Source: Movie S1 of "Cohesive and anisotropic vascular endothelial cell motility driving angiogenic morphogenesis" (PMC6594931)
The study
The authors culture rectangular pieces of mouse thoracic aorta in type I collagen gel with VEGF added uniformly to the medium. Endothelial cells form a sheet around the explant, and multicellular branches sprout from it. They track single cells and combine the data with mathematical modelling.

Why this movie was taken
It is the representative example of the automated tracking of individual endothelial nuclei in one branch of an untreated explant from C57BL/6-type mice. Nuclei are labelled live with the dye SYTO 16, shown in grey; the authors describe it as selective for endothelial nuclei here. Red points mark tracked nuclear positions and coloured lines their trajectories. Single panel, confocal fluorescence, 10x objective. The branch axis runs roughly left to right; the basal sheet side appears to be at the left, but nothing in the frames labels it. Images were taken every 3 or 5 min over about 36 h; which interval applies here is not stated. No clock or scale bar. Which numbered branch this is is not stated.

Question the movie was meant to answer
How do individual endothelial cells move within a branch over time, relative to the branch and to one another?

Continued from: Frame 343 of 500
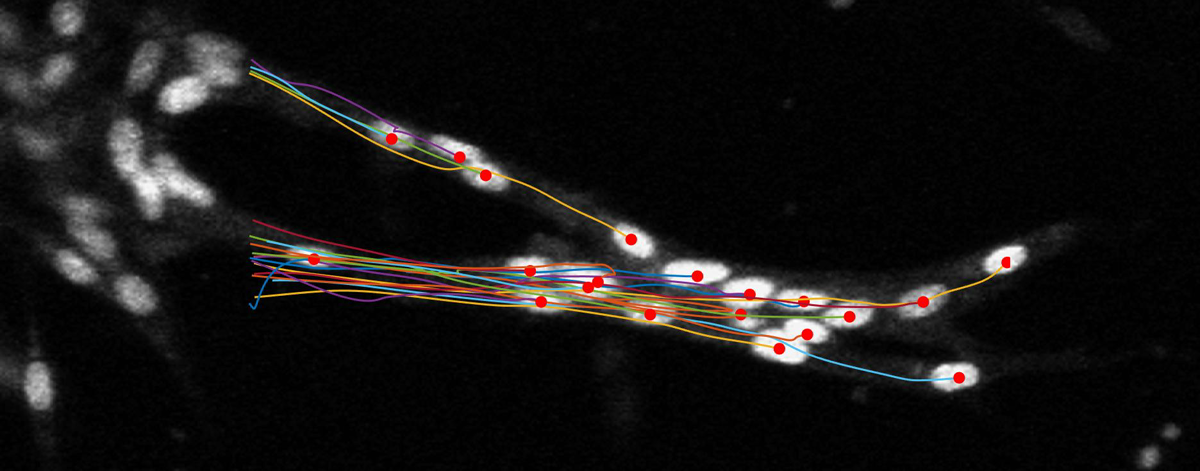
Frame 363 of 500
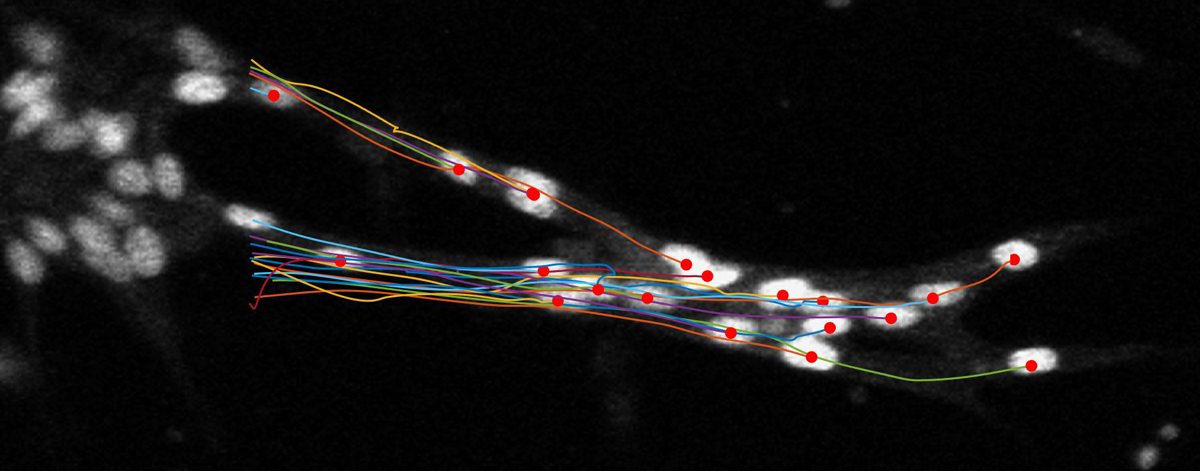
The two sprouts are converging while the main sprout's front changes hands: the lower-arm endothelial cell advances steadily and becomes the most distal nucleus, as the main leader and its follower barely move. The lower arm's own followers fall behind again, so the earlier gain on its leader was brief. This cell is therefore probably driving its own invasion.

The neighbouring sprout's leader moves until its nucleus abuts one in the main cord. This strengthens the case for anastomosis, but a shared junction or lumen is not shown. Behind it, the third cell catches the second until they overlap, and the fourth keeps coming, so that file was only temporarily ordered.

In mid-cord the retreater stalls as a neighbour steadily pulls ahead, though their overlap leaves identities slightly uncertain.

Supply resumes after its lull. A new cell enters the neighbouring sprout, and an elongated nucleus peels out of the crowd at the main entrance and reaches the cord base. The rest of that crowd disperses into the sheet, and the third process's cell finishes withdrawing there.

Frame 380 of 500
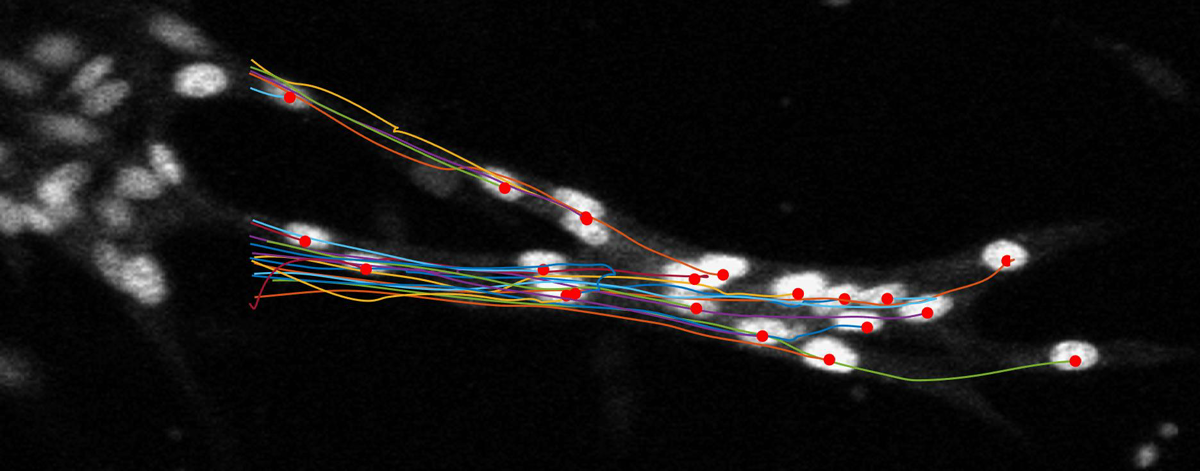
The two sprouts now share moving cells, and opposing movement returns to the main front. The neighbouring sprout's leader enters the main cord and slides distally past the endothelial nucleus it abutted, which backs up, so they swap order early on. This strengthens the case for anastomosis, since the leader seems to use the main cord's path, although nuclei alone cannot show a junction or lumen. The overlapping pair and the fourth cell behind it follow faster than their leader. A dim, untracked nucleus, probably deeper, travels distally alongside them.

The main leader's follower turns back steadily as another cell passes it, while the main leader itself slips back slightly. The lower-arm leader keeps advancing alone, confirming that the two fronts are not coupled. In mid-cord, the retreater moves basally again until it meets an advancing cell, beside a stationary one.

The new entrant runs quickly into the main cord, but no sheet cell clearly follows it; the others mostly rearrange within the sheet.

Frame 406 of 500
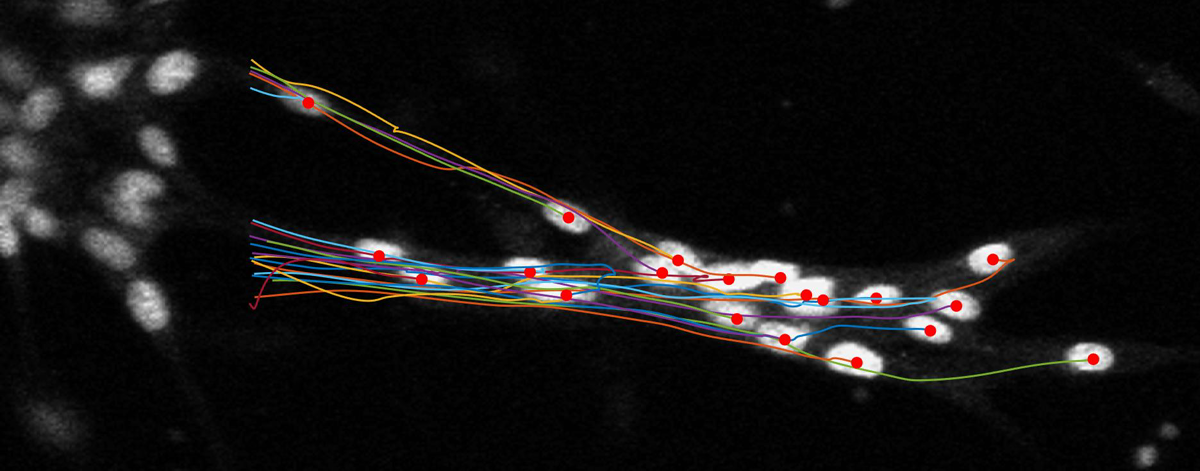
The sprouts' merger now involves several endothelial cells. The neighbouring sprout's overlapping pair travels distally at a nearly constant pace and enters the main cord behind its former leader, while the next cell and the dim untracked nucleus follow. Repeated use of this path strengthens the case for a shared route, though not for a joined lumen. The displaced main-cord cell soon reverses and follows the leader distally, so its retreat was brief and direction remains flexible.

Toward the tip, the main leader's former follower keeps retreating and passes an advancing neighbour at steady speed, despite crowding. Two other cells run forward beneath the fork, quickly then more slowly, narrowing the gap as the main leader's nucleus slips back. The lower-arm leader also slows, while its follower accelerates late; slower invasion at both fronts may be recompressing the cells behind.

Two basal cells continue inward, but no new sheet cell follows. At the entrance, a pair separates, one nucleus shifting toward the third process, suggesting that supply is being redirected or paused.

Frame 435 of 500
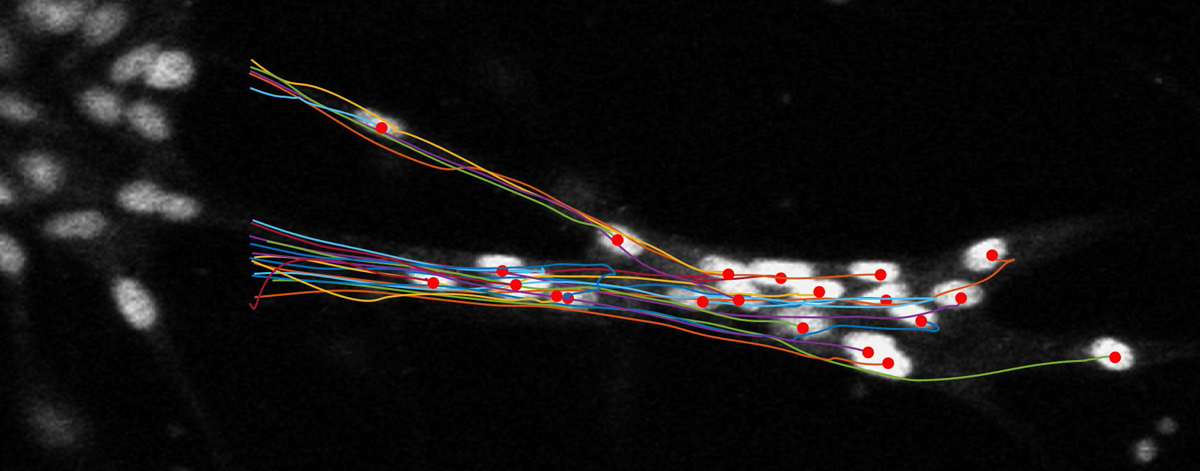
Cells from the neighbouring sprout are now mixing into the main cord, so the shared route does more than feed its rear. The neighbouring sprout's former leader advances steadily past one endothelial nucleus and almost reaches another, both of which stall. Of the pair behind it, one slows while the other speeds up and noses ahead late. The main leader's former follower meanwhile keeps retreating, even faster, past at least three advancing cells. Oncoming traffic evidently does not turn it, and its even path through the overlaps points to a single cell.

The front nuclei remain slow: the main leader barely moves and the lower-arm leader creeps. The main leader's process nevertheless lengthens by roughly a nuclear length, so protrusion can continue while the cell body stays put. The lower-arm follower's late acceleration fades to a stall, and the cell behind catches up until they overlap. A cell near the fork advances, then turns back late, supporting recompression behind slow front nuclei.

In the basal cord, one cell runs past a nearly stalled cell and then a retreating one. No sheet nucleus enters either cord, but one from an overlapping pair shifts toward the main entrance, so supply may soon resume.

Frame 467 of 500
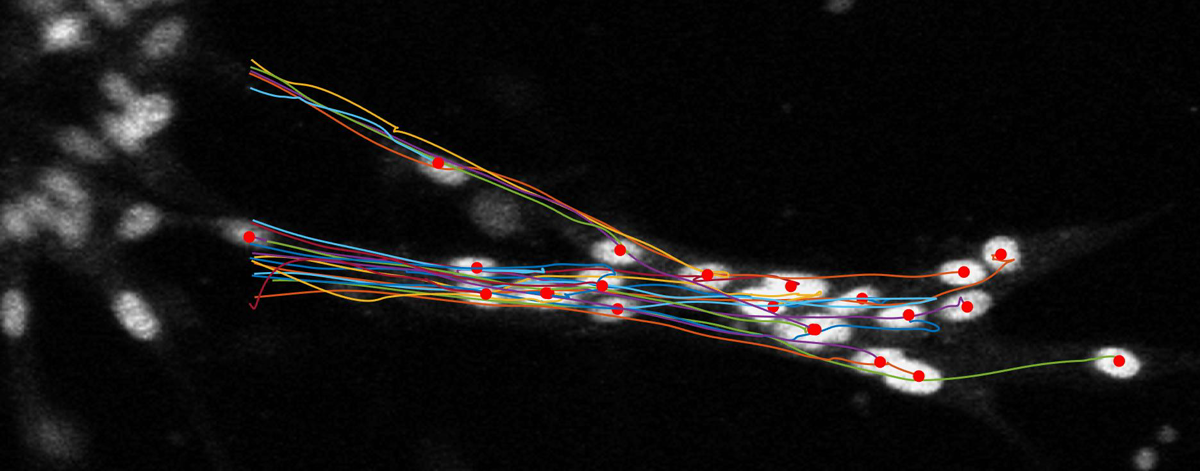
Supply to the main cord resumes as both invasion fronts stay almost stalled, so its cells bunch again behind the tips. At the base, one endothelial cell separates from the overlapping sheet pair, stretches toward the entrance and reaches the cord.

The neighbouring sprout's former leader keeps a nearly constant pace and draws level with a stalled cell just behind the main leader, so a cell from another sprout may soon contest the tip. Behind it several nuclei stall or turn back, one of them increasingly fast, while another advances until it overlaps a slow neighbour. In the lower arm, one of the overlapping followers speeds up and separates from its partner, closing on the leader.

The long-distance retreater continues basally but slows as an oncoming cell, also slowing, comes almost alongside, perhaps reflecting contact. Nearby, a retreating basal cell turns distally, so polarity remains reversible.

In the neighbouring sprout, the newest entrant accelerates late as the cell at the junction stalls. The dim nucleus slides back off that strand, so it is probably not joining the shared route.

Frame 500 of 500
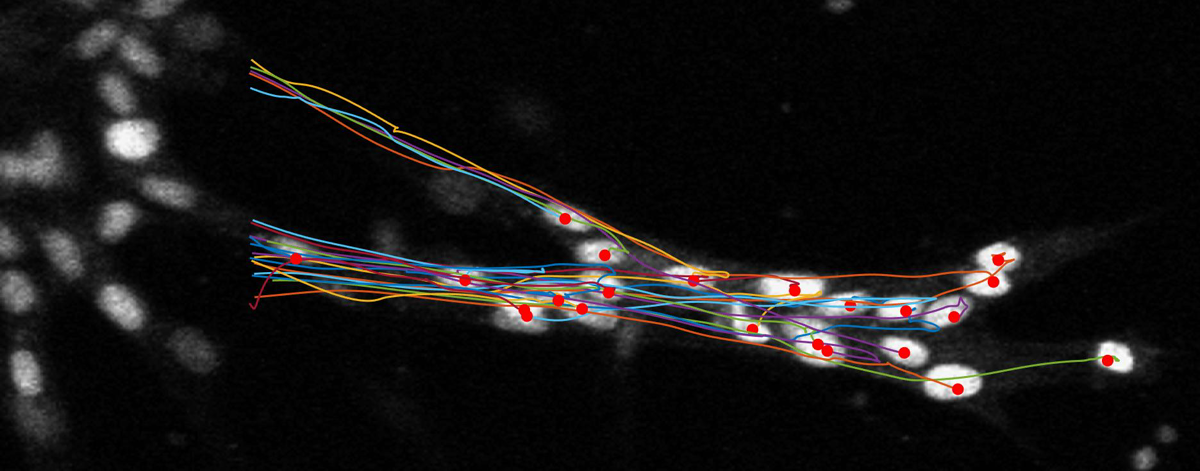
The sprout ends as it has behaved throughout, with endothelial cells migrating individually inside a shared cord and with slow fronts. The neighbouring sprout's former leader passes the stalled cell and comes level with the main leader, then stops, so the tip is contested but not exchanged. The lower-arm leader's nucleus slips back slightly.

Behind it, two cells that overlapped earlier diverge: one advances steadily, while the other reverses, gathers speed and slides past an oncoming cell. Their smooth paths favour passing over rebound, though overlap leaves identities uncertain. The long-distance retreater, as far as I can follow it, also accelerates basally again until it meets an advancing cell, so its earlier slowing was not a lasting response to contact.

Supply continues: the new basal cell moves into the main cord, and the neighbouring sprout's newest cell runs up behind two that slip back. Local polarity and traction probably set each cell's motion, while net influx and protrusion lengthen the branch.

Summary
Endothelial cells crawl individually within shared cords in collagen. Distal processes probably open the matrix path, while cells arriving from the sheet populate it. Times are frames, because the interval is uncertain; if each frame is one acquisition, the movie spans about 25 h (3 min) or 42 h (5 min).

The sprout began as a sparse single file (frame 1). By frame 127 the rear cell had passed two others and taken the front, and both displaced cells had slid back to the base. Influx then thickened the cord (127–190), and new cells took over the lead by 234. The tip split into two separately advancing fronts (254–305), and the lower-arm cell became the most distal (343–363). Meanwhile a neighbouring sprout grew toward the main one, and its leader entered the main cord by 380, followed by others. From about 406 the front nuclei slowed while cells behind them kept advancing, reversing and bunching. Supply from the sheet was intermittent, with some cells withdrawing into it. Two sheet nuclei probably divided (about 131–136 and 161–165); none was recognised within the cords, where bright overlapping nuclei could hide condensation.

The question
Cells move independently along the branch axis, mostly distally, but with unequal, changing speeds, pauses and reversals. They overtake neighbours and pass oncoming cells, so order and tip position are temporary. Net elongation therefore coexists with continual mixing, as earlier tracking of sprouts also found (reviewed in PMC4654812).

The movie answers this clearly in kind: tip exchange at 64–127, retreat and overtaking at 234–254, reordering in the neighbouring sprout at 270–305, a mid-cord cell that turns near 230 and is back in the sheet by about 305, and a long retreat through oncoming cells at 363–435. It answers only partly in quantity, because scale and interval are missing, tracks begin partway along, and overlapping nuclei blur some identities. One branch cannot establish frequencies or mechanism; traction and polarity are my inference.

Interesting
1. The neighbouring sprout delivers cells into the main cord (363–500), and its basal stretch ends nearly empty of nuclei. This could be anastomosis followed by thinning or regression. I am confident that cells share the route, but not of a joined lumen or regression. Live VE-cadherin imaging, dye perfusion and collagen IV staining for empty sleeves would test it.

2. Some retreating cells pass several oncoming cells without turning (406–435), suggesting weak contact inhibition of locomotion in the cord. My confidence is fairly high that this is one cell, because its path is even through each overlap and the authors' Movie S2 follows the same U-turn in this branch as a single cell; occasional slowing at meetings leaves the contact response open. Mosaic membrane and Golgi labels would show identity and polarity; VE-cadherin perturbation would test the role of junctions.

3. Both front nuclei nearly stall while cells crowd behind them (406–500), yet the main leader's process lengthens by about a nuclear length (406–435). Supply alone therefore may not drive the cell bodies forward, and protrusion can be uncoupled from nuclear advance, perhaps because the matrix path is still too narrow. The nuclear slowing is clear, its cause speculative; phototoxicity or VEGF depletion could contribute. Softer collagen, MMP inhibition, VEGF replenishment and local laser ablation of followers would separate these.

